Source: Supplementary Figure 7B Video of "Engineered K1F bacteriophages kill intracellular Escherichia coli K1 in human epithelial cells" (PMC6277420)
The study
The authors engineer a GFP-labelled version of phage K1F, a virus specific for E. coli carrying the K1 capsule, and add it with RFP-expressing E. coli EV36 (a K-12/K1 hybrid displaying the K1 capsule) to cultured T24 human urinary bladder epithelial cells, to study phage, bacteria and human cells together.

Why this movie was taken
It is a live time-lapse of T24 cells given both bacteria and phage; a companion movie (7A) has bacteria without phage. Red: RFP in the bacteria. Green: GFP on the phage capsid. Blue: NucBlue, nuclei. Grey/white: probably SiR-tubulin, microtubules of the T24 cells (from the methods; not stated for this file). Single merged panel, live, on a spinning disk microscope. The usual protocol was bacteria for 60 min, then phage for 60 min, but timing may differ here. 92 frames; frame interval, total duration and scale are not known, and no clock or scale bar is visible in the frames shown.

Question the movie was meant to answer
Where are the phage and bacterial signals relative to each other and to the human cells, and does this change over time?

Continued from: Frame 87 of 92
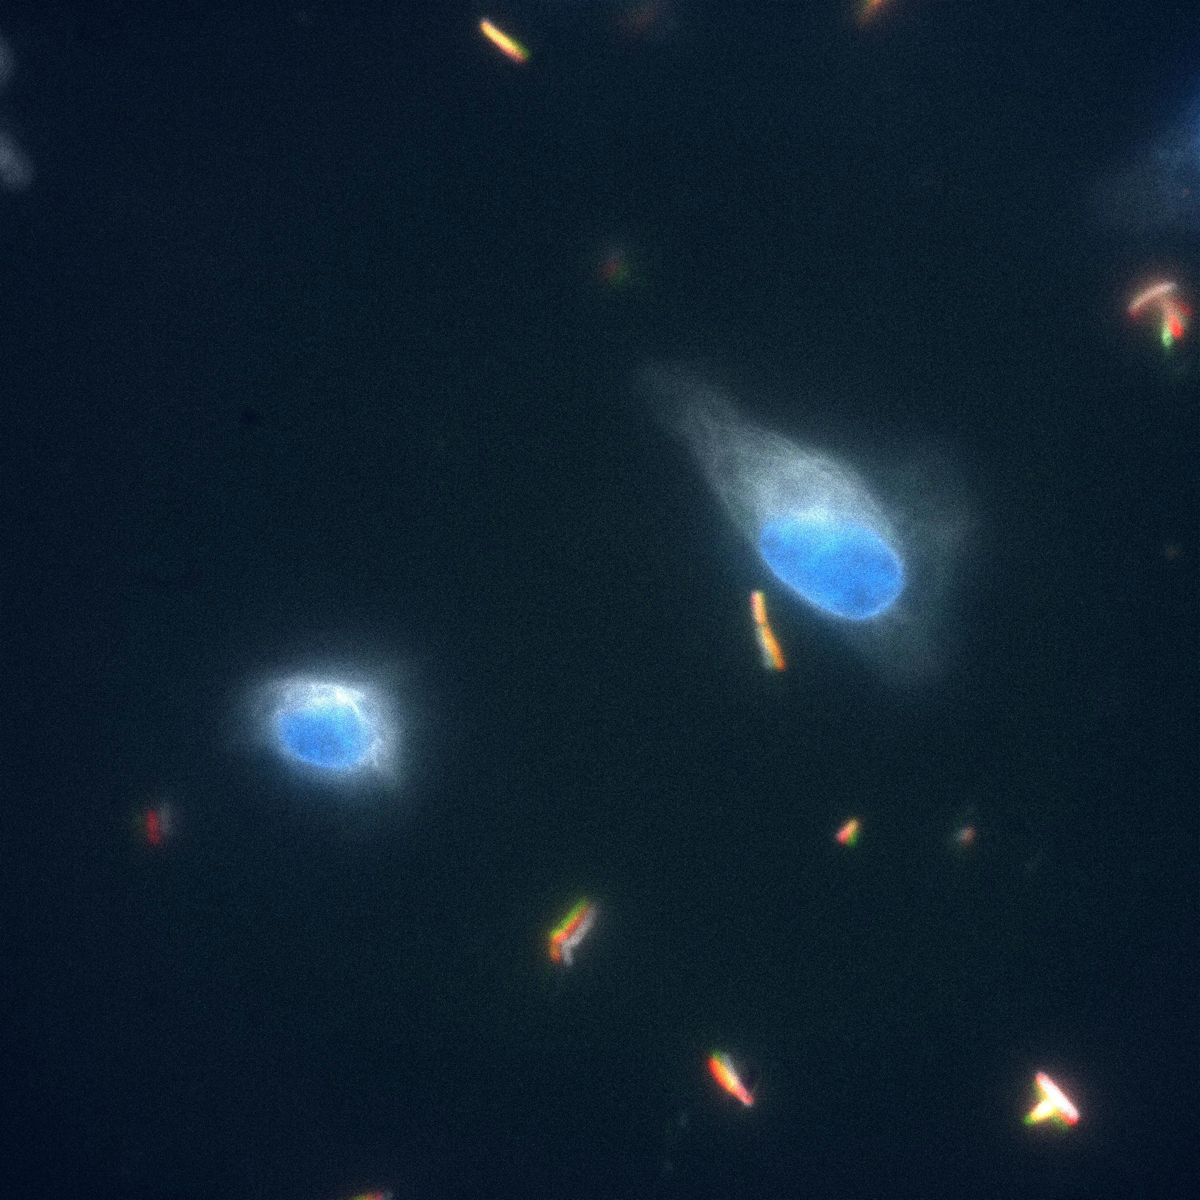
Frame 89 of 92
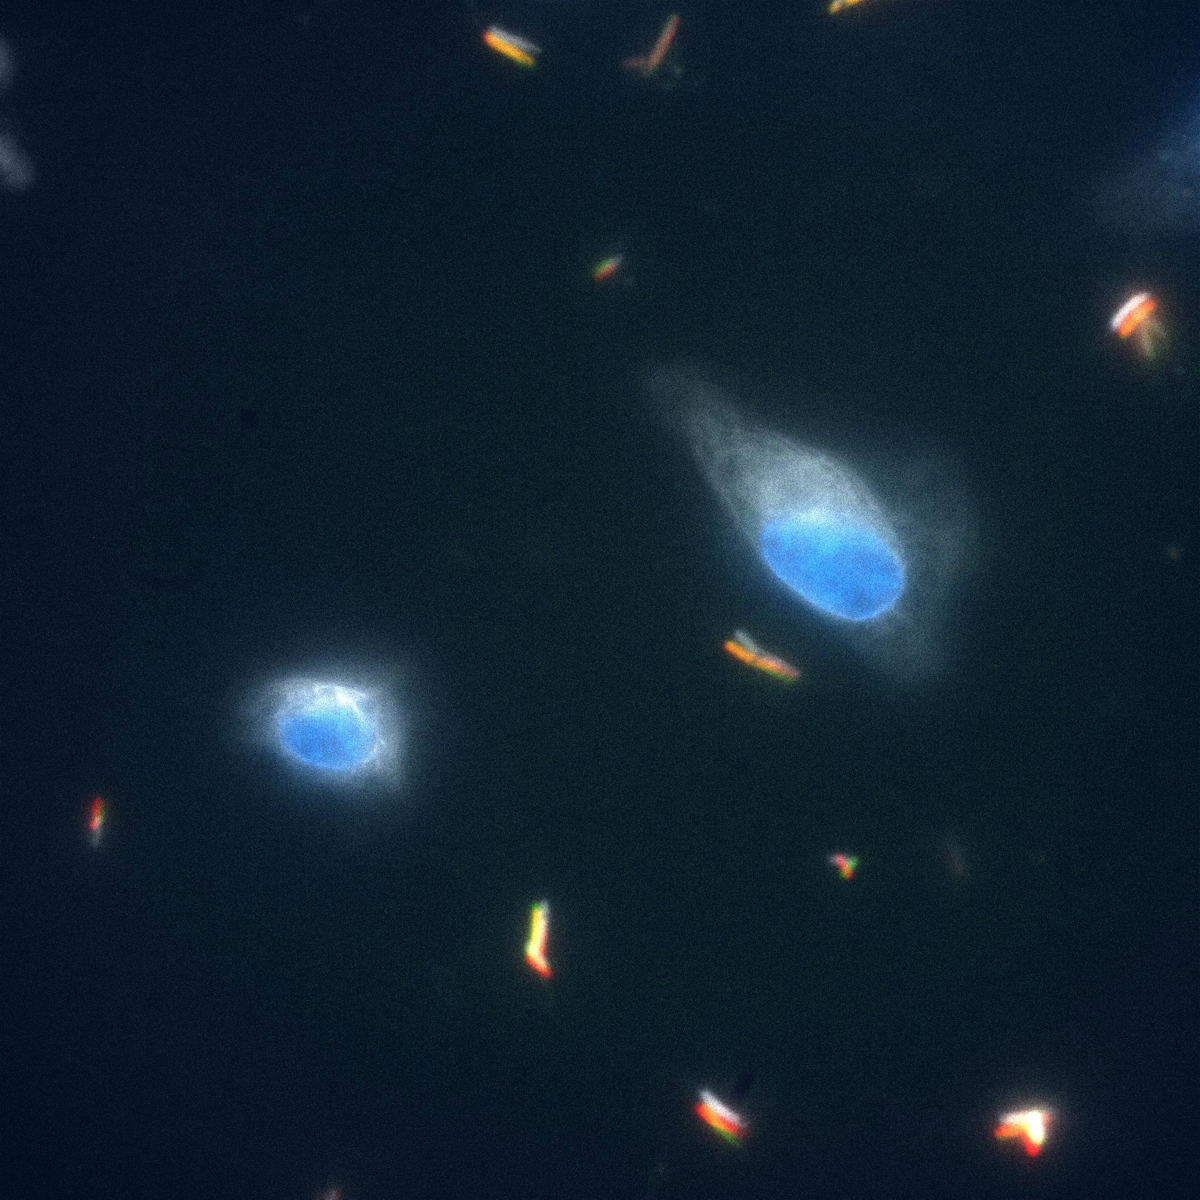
The joined bacteria beside the elongated T24 cell now argue against a tether at the end nearest its nucleus. That end swings away from the flank over both frames, while the opposite end moves much less. The probable tubulin-channel copy also splays at the swinging end and overlaps the RFP at the other, the reverse of frame 87. The pivot has therefore switched ends, so my revived suggestion of contact at the nuclear end looks wrong. Brief contact between the other end and the cell's thin margin remains possible, but free rotation explains this as well.

The surge of frame 87 has ended rather than continued. Most bacteria, including the branched cluster, now creep the opposite way, and steps are back to well under a body length; a slow return of displaced medium would look like this, though those near the process tip mostly turn in place. The angled bacteria far below keep their bend while RFP and capsid-channel signal largely realign, so phage signal stays with them. A dim rod there fades gradually as another, at the top, sharpens, as focus changes predict. No lysis or uptake is visible, and both T24 nuclei are unchanged.

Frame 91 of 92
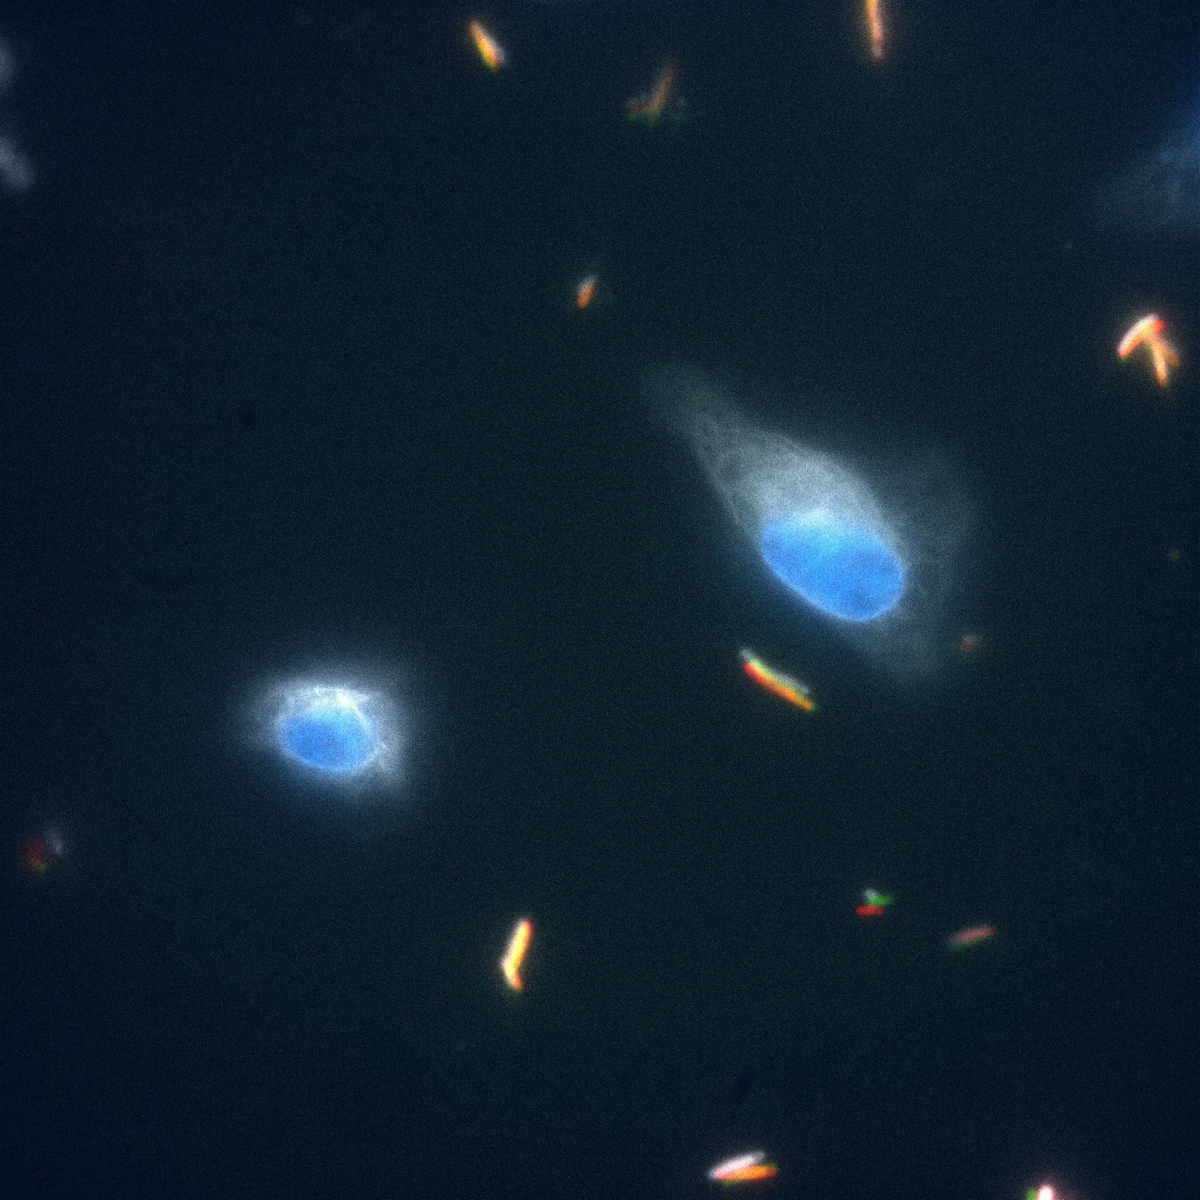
The suspended bacteria now drift largely together in the direction opposite to the surge of frame 87, and this time the joined bacteria beside the elongated T24 cell go with them. Bacteria above that cell approach it while those below recede, some by nearly a body length; only the upper-left rod scarcely follows. Both T24 cells stay put, so the medium is probably moving, and the weak return creep of the previous frames has strengthened. The joined bacteria dim, then sharpen farther from the nuclear flank with both ends displaced, which argues against a fixed tether at either end.

A small bacterium far below shows RFP and capsid-channel signal overlapping, then fully separated. Movement between exposures explains this more simply than phage release. A dim rod nearby sharpens, while the bright group beneath them leaves view without bursting.

A faint RFP-bearing speck reappears just outside the elongated cell's opposite margin, possibly the bacterium lost earlier, returning to focus. Uptake is not shown, and T24 nuclei are unchanged.

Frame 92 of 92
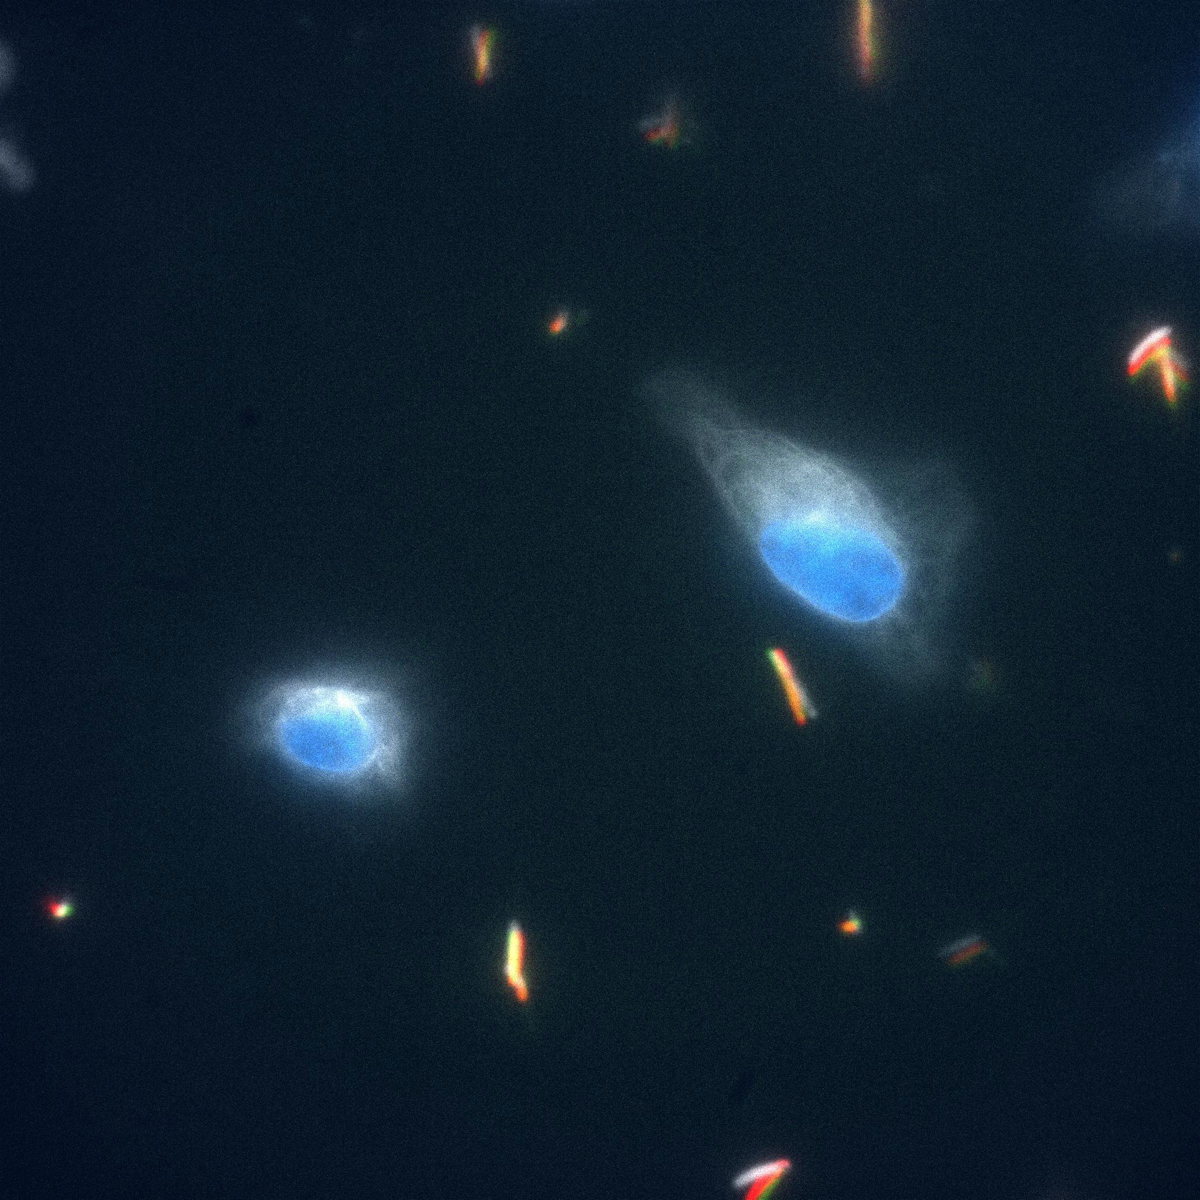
The bacteria are still suspended at the end, with the shared drift continuing: nearly all shift the same way, from above the T24 cells toward below them, though their sideways movements differ and both T24 cells stay put. The joined bacteria beside the elongated cell rotate about their middle, one end swinging toward the nuclear flank without touching it, as free tumbling predicts.

The small bacterium far below brings its separated RFP and capsid-channel signals back together, confirming that frame 91 showed movement rather than phage release. The blurred bacterium below the compact cell returns as a sharp, nearly end-on spot, while the speck outside the elongated cell's margin blurs away, probably leaving focus.

Across the movie, the bright phage signal travels with bacteria outside the T24 cells, and only faint threads and a diffuse haze carry it elsewhere. The bacteria's GFP relative to RFP has dropped by about a third since the start, so no build-up of capsids is visible, although GFP bleaching could hide one. Lysis, stable adhesion and uptake are not demonstrated; the recording may be too short, and single-plane imaging leaves hidden internalised bacteria unresolved. T24 nuclei remain intact.

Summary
K1F normally recognises the K1 capsule, cleaves its polysialic acid, injects DNA, multiplies and lyses *E. coli*. This movie shows association between phage-channel signal and bacteria, but not the steps that would follow. From frame 1, most RFP-positive rods already carry capsid-channel signal outside the T24 cells. They tumble, drift and leave focus, and several return intact, including the joined rods beneath the elongated T24 cell (frames 15, 33 and 50).

Those joined rods reach the nuclear flank twice, around frames 24–29 and 75–87, and leave both times, so brief contact is possible but lasting attachment is unlikely. A small jolt at frame 86 precedes a one-frame surge of the medium (frame 87), then an opposite drift (frames 88–92). A small clump beside the elongated cell remains linked through many rotations (frames 26–92). T24 nuclei stay smooth, but the elongated cell is not static: its thin margin beyond the nucleus spreads by nearly half between frames 55 and 79, then partly withdraws. Elapsed times are unknown.

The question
The movie answers partly. Bright capsid-channel signal stays with RFP-positive bacteria, mostly outside and between the T24 cells, from frame 1 to frame 92. Faint threads with little RFP (one trailing from the clump, frames 22–89) and a diffuse haze carry the rest. Overlap and separation alternate in the same rods (frames 55, 91 and 92), which fits movement between exposures better than phage release. The change over time is a fall of about a third in the bacteria's GFP relative to RFP, mostly by frame 65; bleaching is the likely cause, and no capsid build-up shows. No sustained shift onto or into T24 cells is seen; the bacterium over the elongated cell's margin (frames 72–86) cannot be placed above, beneath or inside. In the companion movie without phage, bacteria show RFP and tubulin-channel copies but no separate GFP copy. This supports real phage signal here, if GFP was also imaged there, and shows that the tubulin-channel copy does not need phage.

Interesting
1. Some bacteria stay joined yet flexible: the rods beneath the elongated cell bend at a mid-length gap (frames 33–64), and the nearby clump pivots at one end and trails a thread. Incomplete separation, surface adhesion or sticky debris could explain this. I am confident of the linkage, not its cause. Membrane, septum and DNA labels, with and without phage, would help.

2. Phage load may differ between neighbours: the clump's hinged third bacterium keeps a lower GFP:RFP ratio than the pair (about 0.3–0.4 against 0.4–0.7, frames 51–84). A fixed bleed-through would not do this, but focus and unequal RFP expression could. Confidence is moderate. Single-label controls and a capsule stain would test it.

3. Phage-signal-positive rods show no visible burst. They may be early in infection or resistant, carry adsorbed but non-productive phage, or the movie may be short; in liquid culture infected at a low phage dose, EV36 losses appeared from about 80 minutes (PMC7264188). Confidence is moderate for followed rods and low for the cause. Timed imaging with a permeability dye and plaque counts would distinguish these.

